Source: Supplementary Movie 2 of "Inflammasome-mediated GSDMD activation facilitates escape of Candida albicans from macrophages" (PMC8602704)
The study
The authors infect mice and cultured macrophages with C. albicans and test what host cell-death proteins and fungal features do in the interaction. C. albicans can grow as single yeast cells or as filaments (hyphae).

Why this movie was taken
To compare mouse bone marrow-derived macrophages incubated with wild-type C. albicans (top row) or the cph1Δ/Δ, efg1Δ/Δ mutant (bottom row), a strain defective in filamentous growth. Macrophage genotype is not stated for this movie; probably wild type. Fungi were opsonised with mouse serum and added at 10 per macrophage. Left: brightfield merged with propidium iodide (PI); right: PI alone. PI (red) is a dye that intact membranes keep out; it reports loss of plasma membrane integrity. Widefield, 20x dry lens, stated as one image every 5 min for 13 h. No clock or scale bar is visible in the frames supplied, and the file's frame count does not match that interval, so time per frame is uncertain.

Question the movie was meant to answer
How do the fungi and macrophages behave over time with each strain, and does PI signal appear, when and where?

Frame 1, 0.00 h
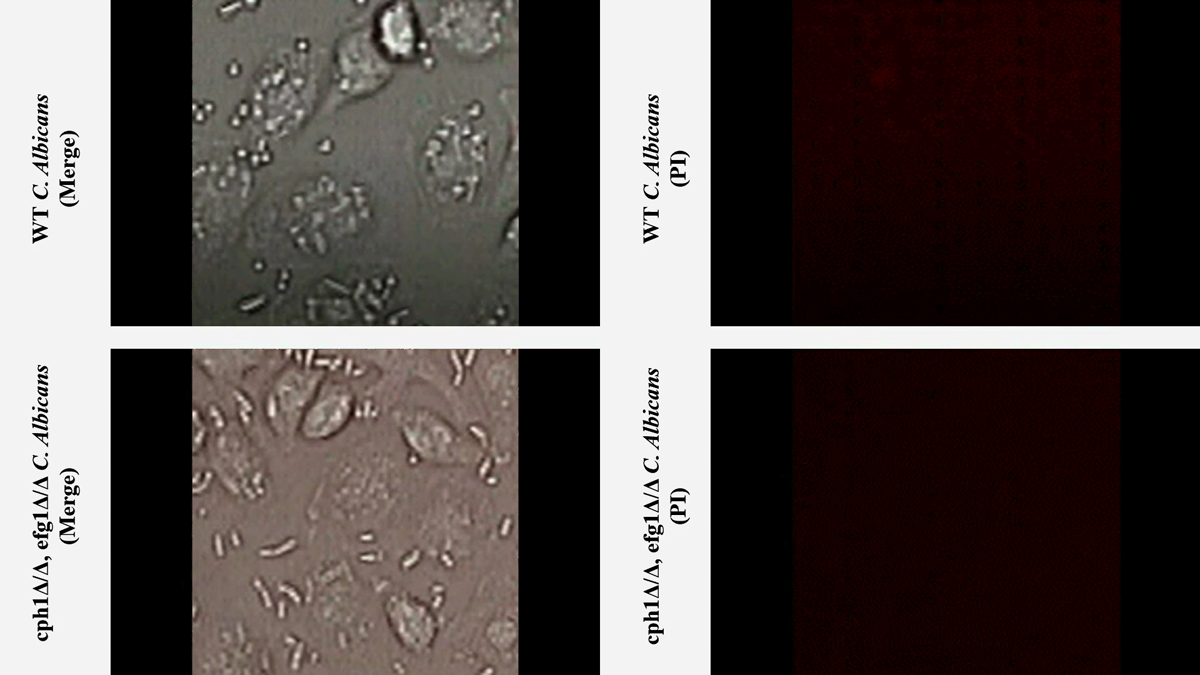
Macrophages are meeting *Candida albicans* as compact cells, before any long hyphae have formed, and their plasma membranes are still largely intact. Bone marrow-derived macrophages normally bind serum-opsonised fungi through complement and Fc receptors, as well as receptors for the fungal wall, then engulf them into phagosomes that acidify and fuse with lysosomes. Wild-type *Candida* can respond to serum, warmth and the phagosome by switching to hyphal growth, driven largely by the transcription factors Efg1 and Cph1. The mutant lacks both, so the comparison asks whether filamentation changes the fungus's escape from macrophages and the host's loss of membrane integrity.

In the wild-type row, small round yeasts and a few short rods cluster over the spread macrophages, so uptake has probably begun, although brightfield cannot separate engulfed fungi from those lying on top. Mutant cells are short rods, many still free between macrophages; this elongated yeast shape is not itself evidence of hyphae. Most macrophages are flat and granular, but one wild-type-row cell is rounded and highly refractile, perhaps stressed or loosely attached. PI marks no clear nuclei in either row; one faint patch near a yeast-laden macrophage barely exceeds background, too weak to call death.

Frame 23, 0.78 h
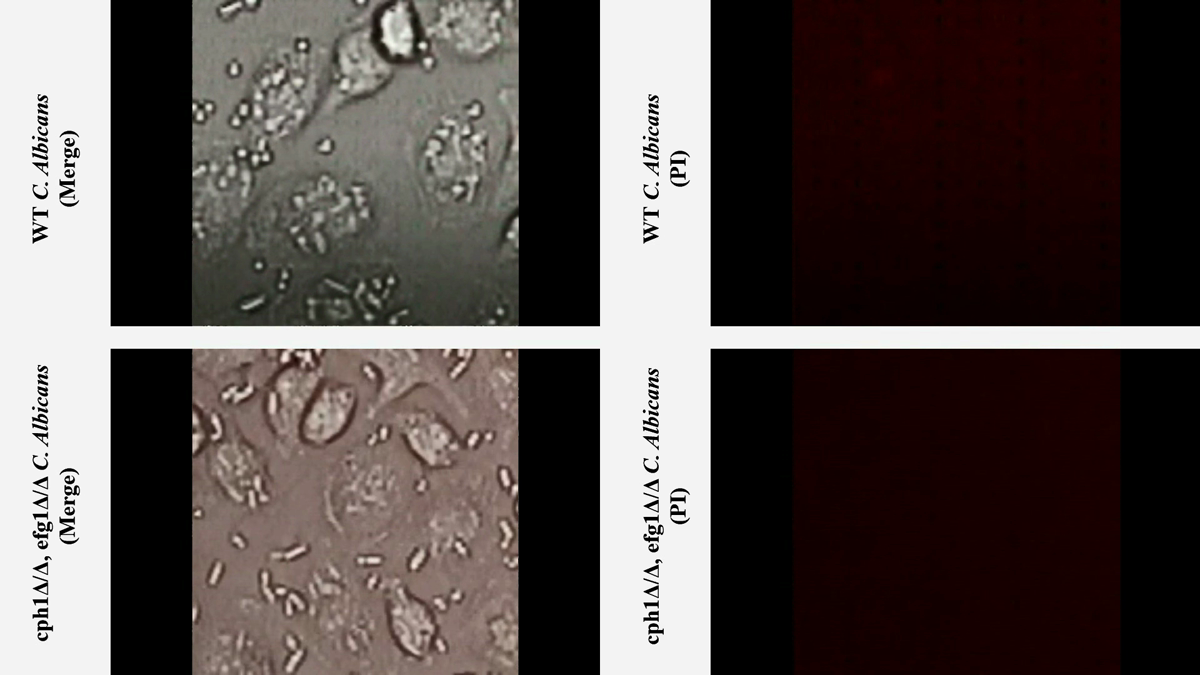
The mutant fungi are being redistributed around living macrophages, still as separate short rods with no filaments. *Candida* has no means of swimming, so loose rods have probably drifted or settled, while others were pulled in by macrophage membranes. Rods strung beside the paired macrophages now sit in a tighter clump against them, and several rods remain pressed to the neighbouring cell. This would fit capture through opsonin receptors, but brightfield cannot show whether the rods are inside. The macrophages largely keep their places, with modest changes in outline; one near the pair shows a clearer thin, pointed extension, as expected of an actin-driven, exploring cell.

The wild-type row shows no change, with even loose yeasts fixed in place. Because the mutant row also changes in a single step, images were probably held, so this stillness does not show that wild-type hyphal growth is delayed. PI labels no nuclei with either strain, so there is no evidence yet of membrane rupture.

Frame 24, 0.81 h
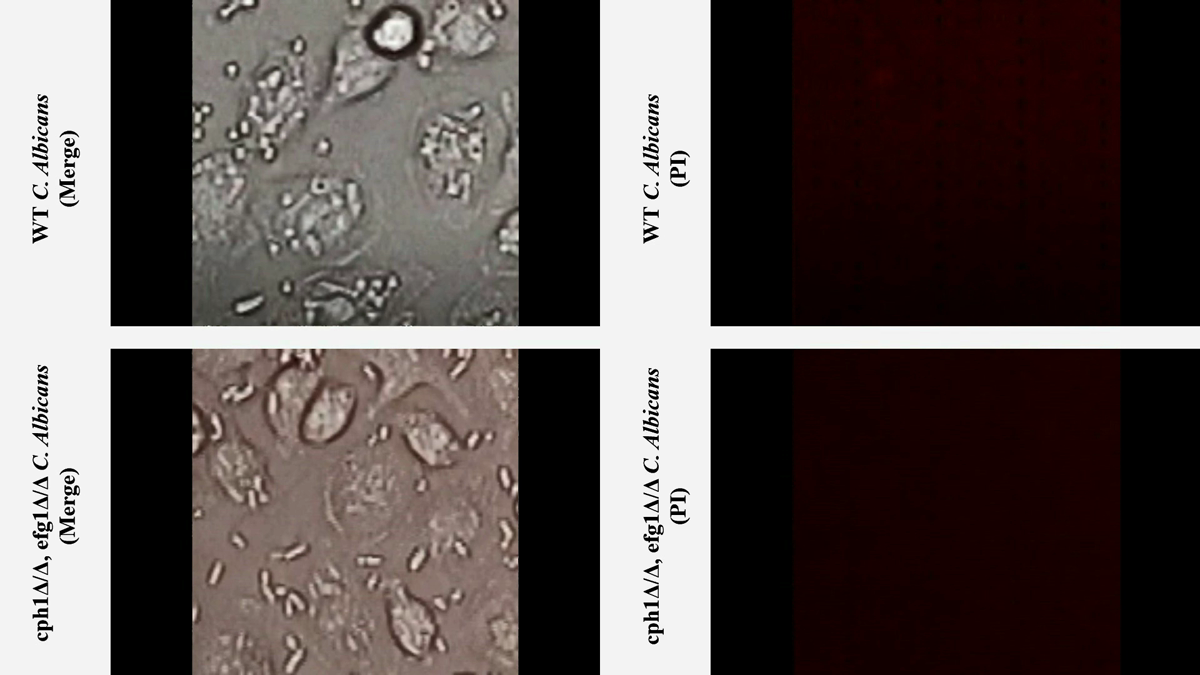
Wild-type *Candida* is probably beginning the yeast-to-hypha switch on or inside the macrophages. Several fungi over the central and right-hand macrophages now look like short rods where rounder yeasts sat before, and one at the right-hand cell's upper edge has drawn out into a short projection. These would fit early germ tubes, in which Efg1- and Cph1-dependent programmes direct wall growth to one pole, but rotation or refocusing could also make a yeast look longer. Several loose yeasts remain round, perhaps because contact or the phagosome adds a cue.

The macrophages are still active: thin, curved margins are clearer around the central and lower cells, probably actin-rich lamellae. One loose yeast nearby has gone from its place, whether captured or drifted. The refractile macrophage is now rounder, yet excludes PI.

The mutant row is unchanged, probably a held image, so it offers no comparison here. PI labels no nuclei with either strain, so any early elongation precedes detectable membrane rupture.

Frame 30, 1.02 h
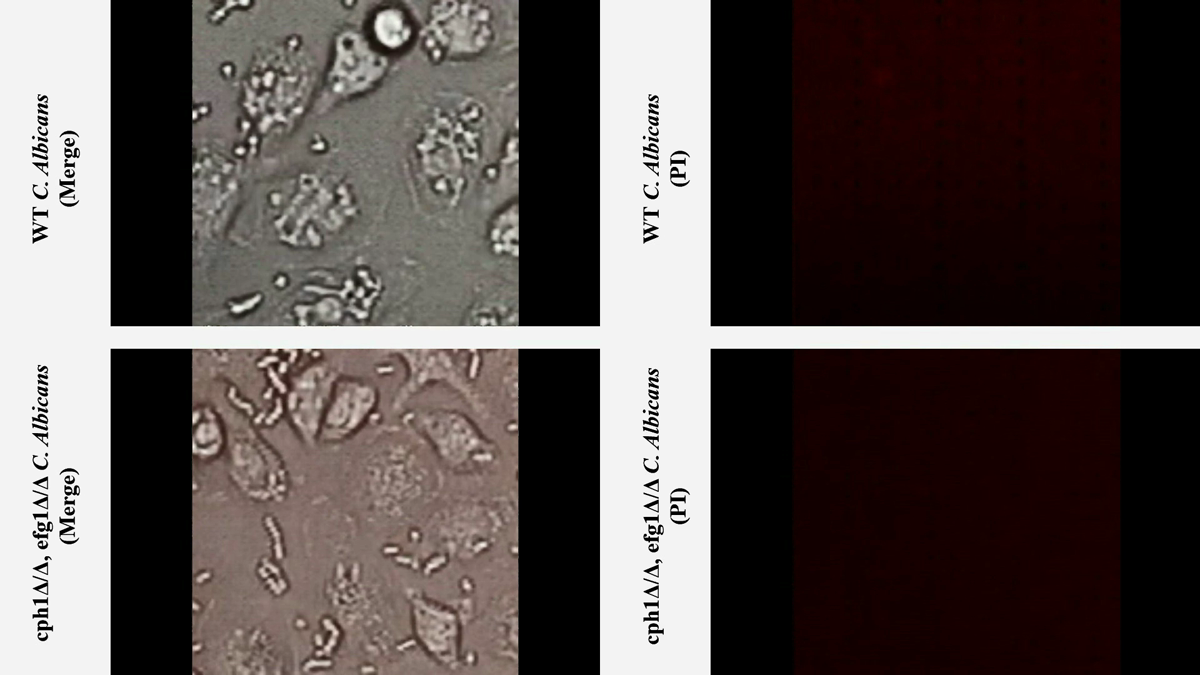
Mutant *Candida* is collecting into short strings and clumps, with fewer single rods left between macrophages. Rods lie end to end beside the paired macrophages and in the open spaces, with visible breaks between cells. This probably combines budding, in which daughters stay attached, with drift and clumping, and some rods may have been captured. The segmented strings are not evidence of true hyphae. The macrophages remain motile: one of the pair tapers to a point, and the lower cell passes from teardrop to rounder to angular, as actin-driven remodelling would produce.

Wild-type fungi shift with their macrophages but form no long filaments. The projection on the right-hand macrophage is no longer distinct among the fungi bunched there, so my germ-tube reading is weaker; movement or focus could explain it. The macrophage touching the refractile cell now shows dark, round spots, perhaps vacuoles or out-of-focus yeasts in phagosomes.

PI still labels no nuclei with either strain, so these fungal loads have not yet caused detectable membrane rupture.

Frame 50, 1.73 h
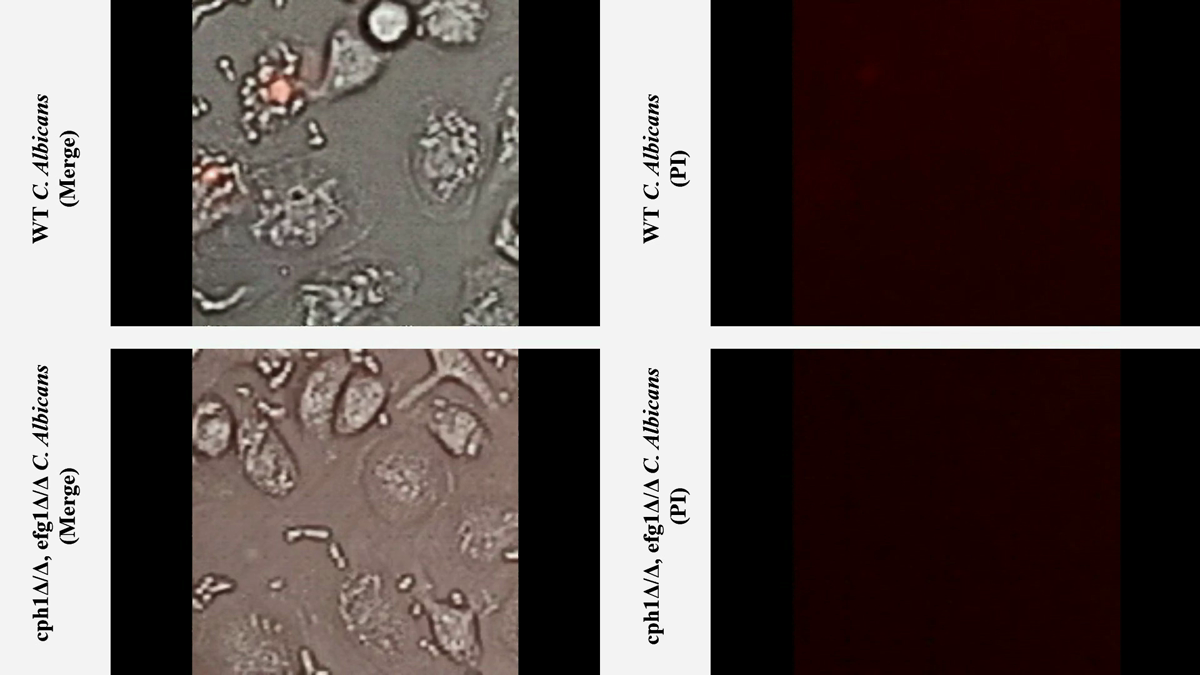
Two macrophages carrying wild-type *Candida* have now lost plasma membrane integrity, in quick succession. The one at the left edge takes up PI first, at about 1.5–1.6 h, after its fungi had become sharper and more refractile. The heavily loaded upper macrophage follows by 1.7 h, with PI in a compact central spot, probably its nucleus, as its body draws in around the beaded fungi. Neither shows a long hypha piercing it, so rupture may reflect regulated lysis, such as gasdermin pores in pyroptosis, or damage by short filaments hidden in phagosomes. The PI-only panel has not yet shown either signal, so it runs behind the merge.

The switch itself gains support: a loose wild-type rod has lengthened into a curved, probably hyphal filament. Other loaded macrophages exclude PI and keep thin lamellae, so fungal load alone does not set the timing.

The elongated macrophage among the mutant fungi opens its upper end into lobes, and rods then lie within its outline, probably engulfed. Rods beside the paired macrophages become fewer, through such capture or drift. No filaments form there, and every macrophage still excludes PI.

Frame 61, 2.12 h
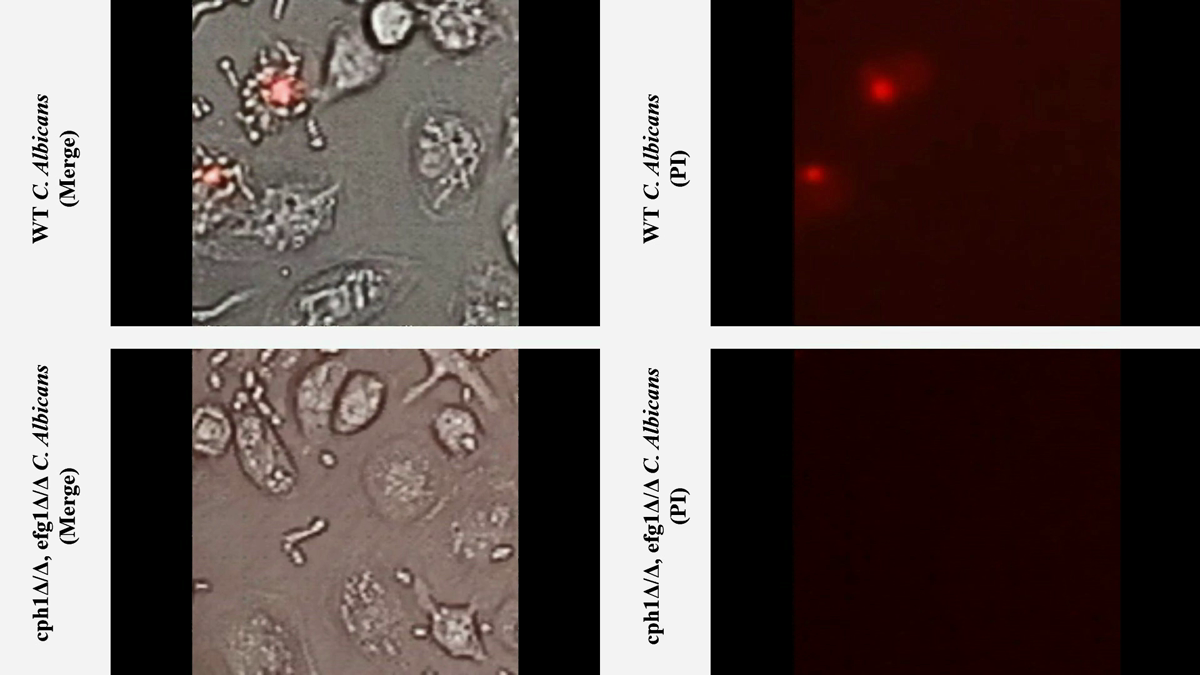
Both ruptured macrophages stay permeable, and PI keeps collecting in each as a compact spot with a dimmer haze beside it. PI brightens on binding nucleic acid, so the spot is probably the nucleus and the haze RNA in the collapsed cytoplasm, or blur. The PI-only panel now shows the left-edge cell first and the upper cell soon after, repeating the order seen in the merge about 20 minutes late.

Wild-type fungi are still elongating: the curved filament near the left edge is longer and straighter, filaments appear above the upper dead cell, and fungi in the lower and right-hand macrophages look more rod-like. Yet these hosts exclude PI, so early elongation alone is not enough to rupture them. The loaded macrophage on the far side of the refractile cell behaves differently: it contracts around its fungi and its outline becomes blebbed while it still excludes PI, so its body collapses before any detectable leak.

The mutant string bends and pivots freely without extending, as loosely joined cells would. More short rods gather at the elongated macrophage, where capture is possible, and PI stays absent.

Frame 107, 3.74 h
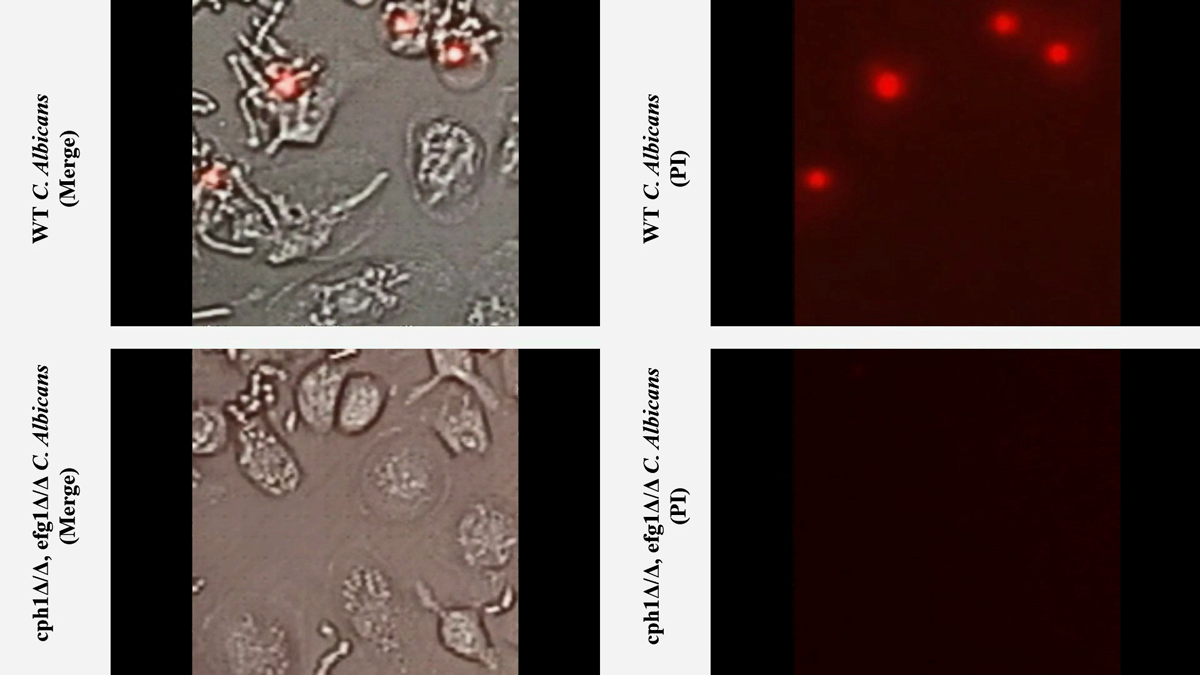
Wild-type *Candida* has begun a second round of macrophage lysis as its filaments lengthen. The macrophage beside the refractile cell takes up PI first and keeps a pale, rounded bleb around its fungi, suggesting water entering through a leaky membrane, as in pyroptosis or other lytic death. The refractile cell follows, losing its bright outline as PI enters, so its earlier rounding probably reflected stress. Again the PI-only panel trails the merge but repeats the order.

Hyphae now radiate from the upper corpse, so host lysis has not stopped fungal growth. The neighbouring living macrophage crawls onto it and spreads among the filaments, perhaps trying to engulf corpse or fungi. Next to the left-edge corpse, a macrophage is drawn into a long point, probably around a growing hypha, yet excludes PI: stretching alone need not rupture the membrane.

Mutant rods regroup into short strings, and a clump builds on the elongated macrophage by budding or capture. Its macrophages stay motile and show no clear PI; a speck near that clump barely exceeds background.

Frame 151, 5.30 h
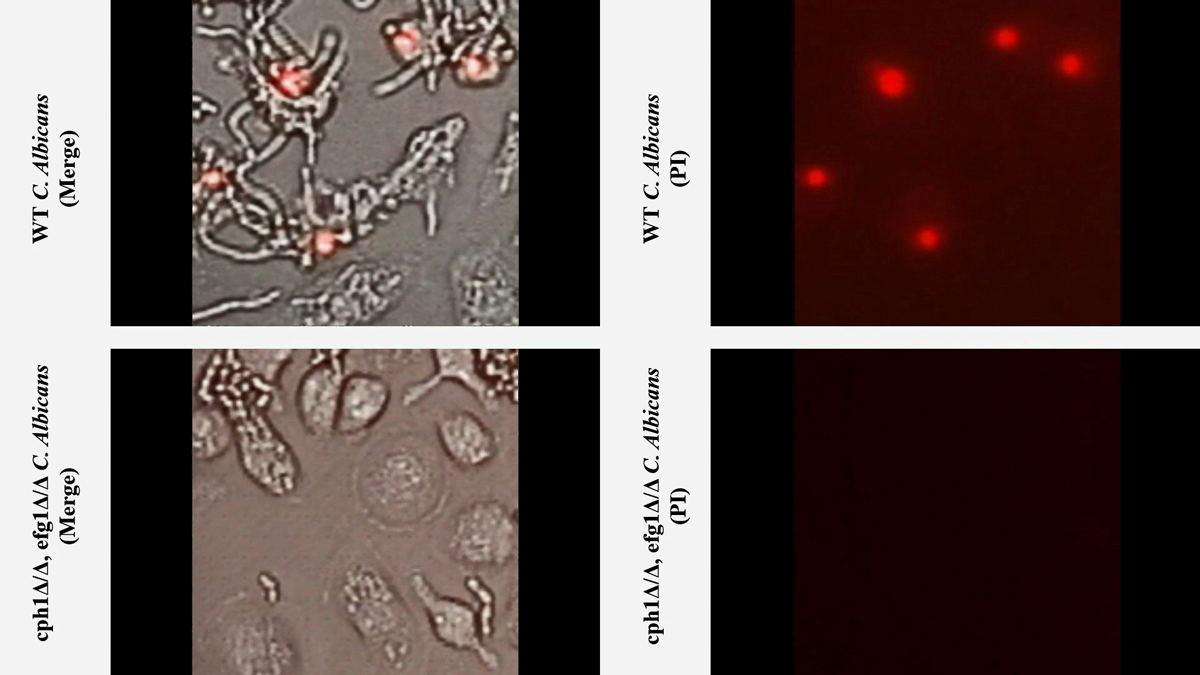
Wild-type *Candida* has outgrown another host: the macrophage earlier drawn into a long point has now ruptured. Its body first contracts around thickening filaments while a hypha bridges toward its right-hand neighbour; only later, at about 4.8 h, does PI enter, as a compact, probably nuclear spot at the base, again first in the merge. That delay suggests stretching was tolerated until mechanical damage, candidalysin (the hyphal toxin) or gasdermin pores breached the membrane; PI cannot tell which.

The neighbour, rounded before, elongates along the bridging hypha, probably trying to engulf it. A rod long visible inside it also lengthens past its lower margin as a hanging hypha, yet it excludes PI, so a hypha can leave a host, or push out a tight membrane sleeve, without a detectable leak. Hyphae from the left-edge and upper corpses now interlace, and the pale bleb on the earlier corpse is gone, probably collapsed or burst.

Mutant fungi build a larger beaded mass on the elongated macrophage, by budding or accumulation, and a second clump appears near the branched cell. Neither forms filaments. The faint PI speck shifts within the fungal mass and fades, never above about a tenth of a dead host's signal, so it is more likely a permeable yeast or debris than a macrophage nucleus. Fungal bulk alone has not ruptured these hosts.

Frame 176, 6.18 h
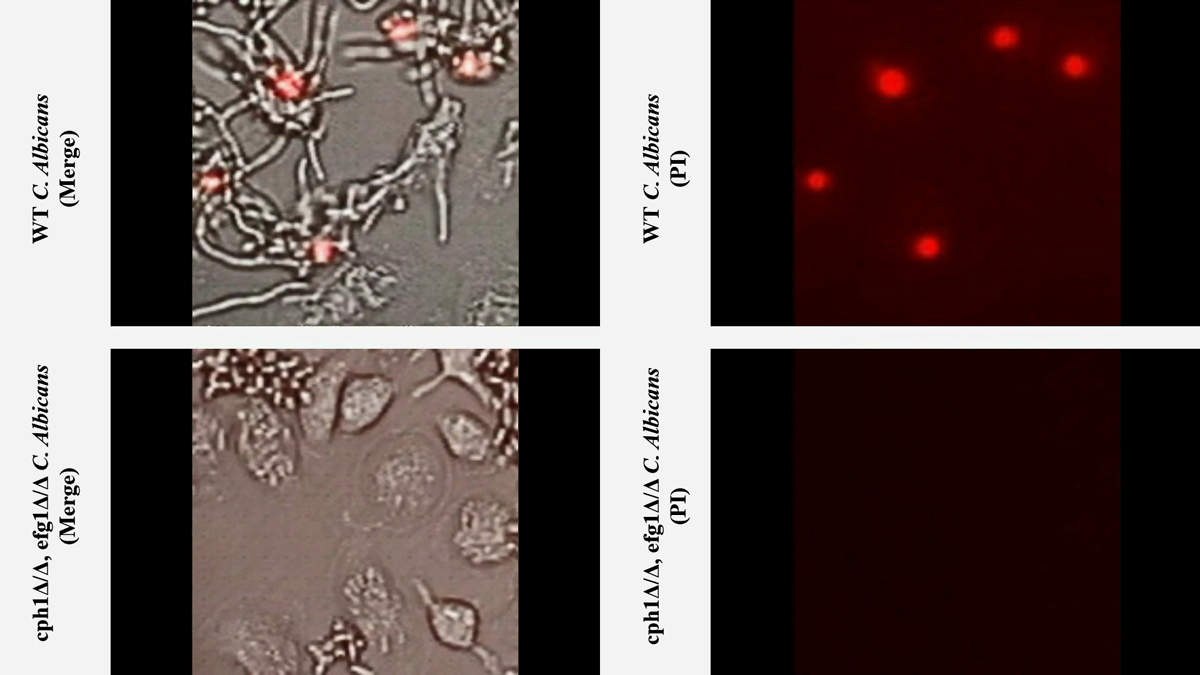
Wild-type *Candida* keeps growing through and beyond dead hosts, but no further macrophage ruptures: PI stays confined to the same five, probably nuclear, spots. A new hypha pushes sideways out of the upper corpse, and the filament hanging below the stretched macrophage lengthens steadily, as expected of growth concentrated at the tip. That macrophage gradually thins along the bridging hypha and gathers at its far end, leaving filaments exposed. It may be retracting or being deformed by what it cannot enclose, yet it still excludes PI, so the membrane again withstands severe distortion for a while.

Mutant fungi expand as a packed mass of short cells, spreading toward the paired macrophages, probably by budding plus accumulation. The elongated macrophage separates from this mass and becomes rounder, so much of the clump was probably outside it. Another clump arrives abruptly beside a lower macrophage, too fast for budding alone, while loose rods near the branched cell vanish, probably by drifting. PI remains absent.

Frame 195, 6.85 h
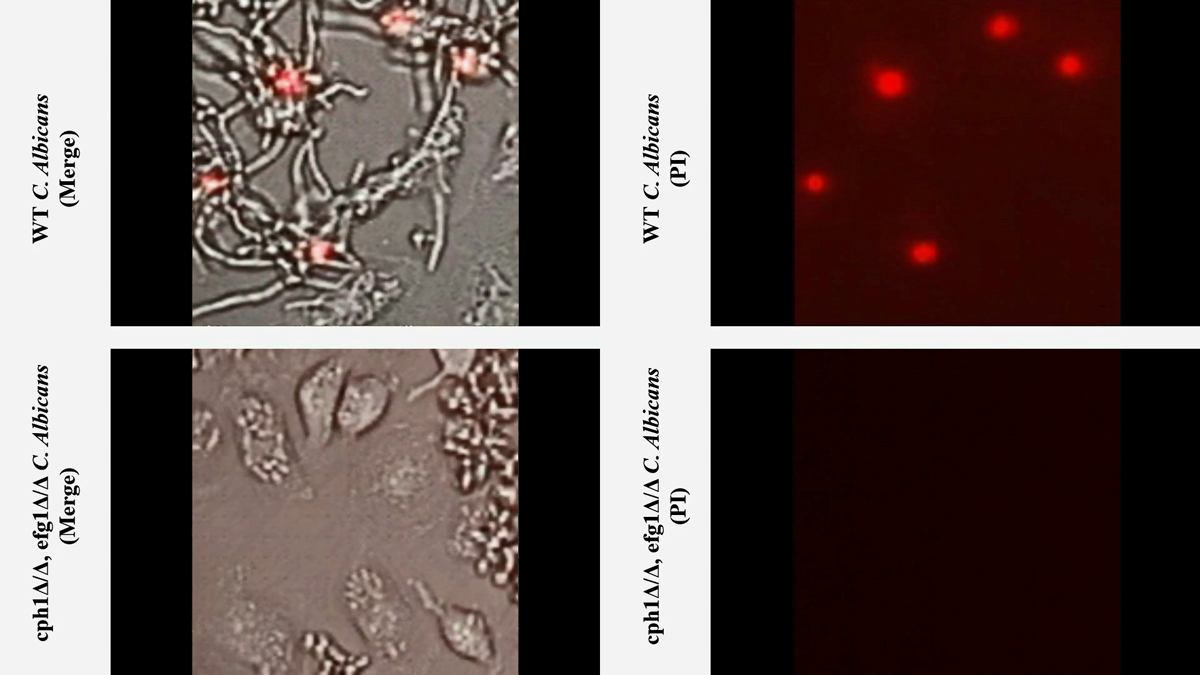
Mutant *Candida* is accumulating as loosely held aggregates rather than lodging in its hosts. The mass above the formerly elongated macrophage breaks up and leaves within a few images, uncovering an intact, granular cell and supporting the view that most of that clump was outside. Meanwhile the mass at the right edge advances over two macrophages, hiding the upper one; its front spreads within a few images, too fast for budding, so movement or settling of joined cells probably dominates. The cells remain short, and PI stays absent even under this load. The uncovered macrophages keep changing shape, and the central one flattens into a thin, spread sheet.

Wild-type hyphae still extend without rupturing a sixth host. The sideways filament from the upper corpse lengthens and bends, more hyphae reach down from that corpse, and the bridge now appears to reach a second-round corpse. The stretched macrophage is drawn into a narrow sleeve along this bridge, yet excludes PI. Filaments also crowd the lower macrophage, perhaps overlying it, without detectable loss of membrane integrity.

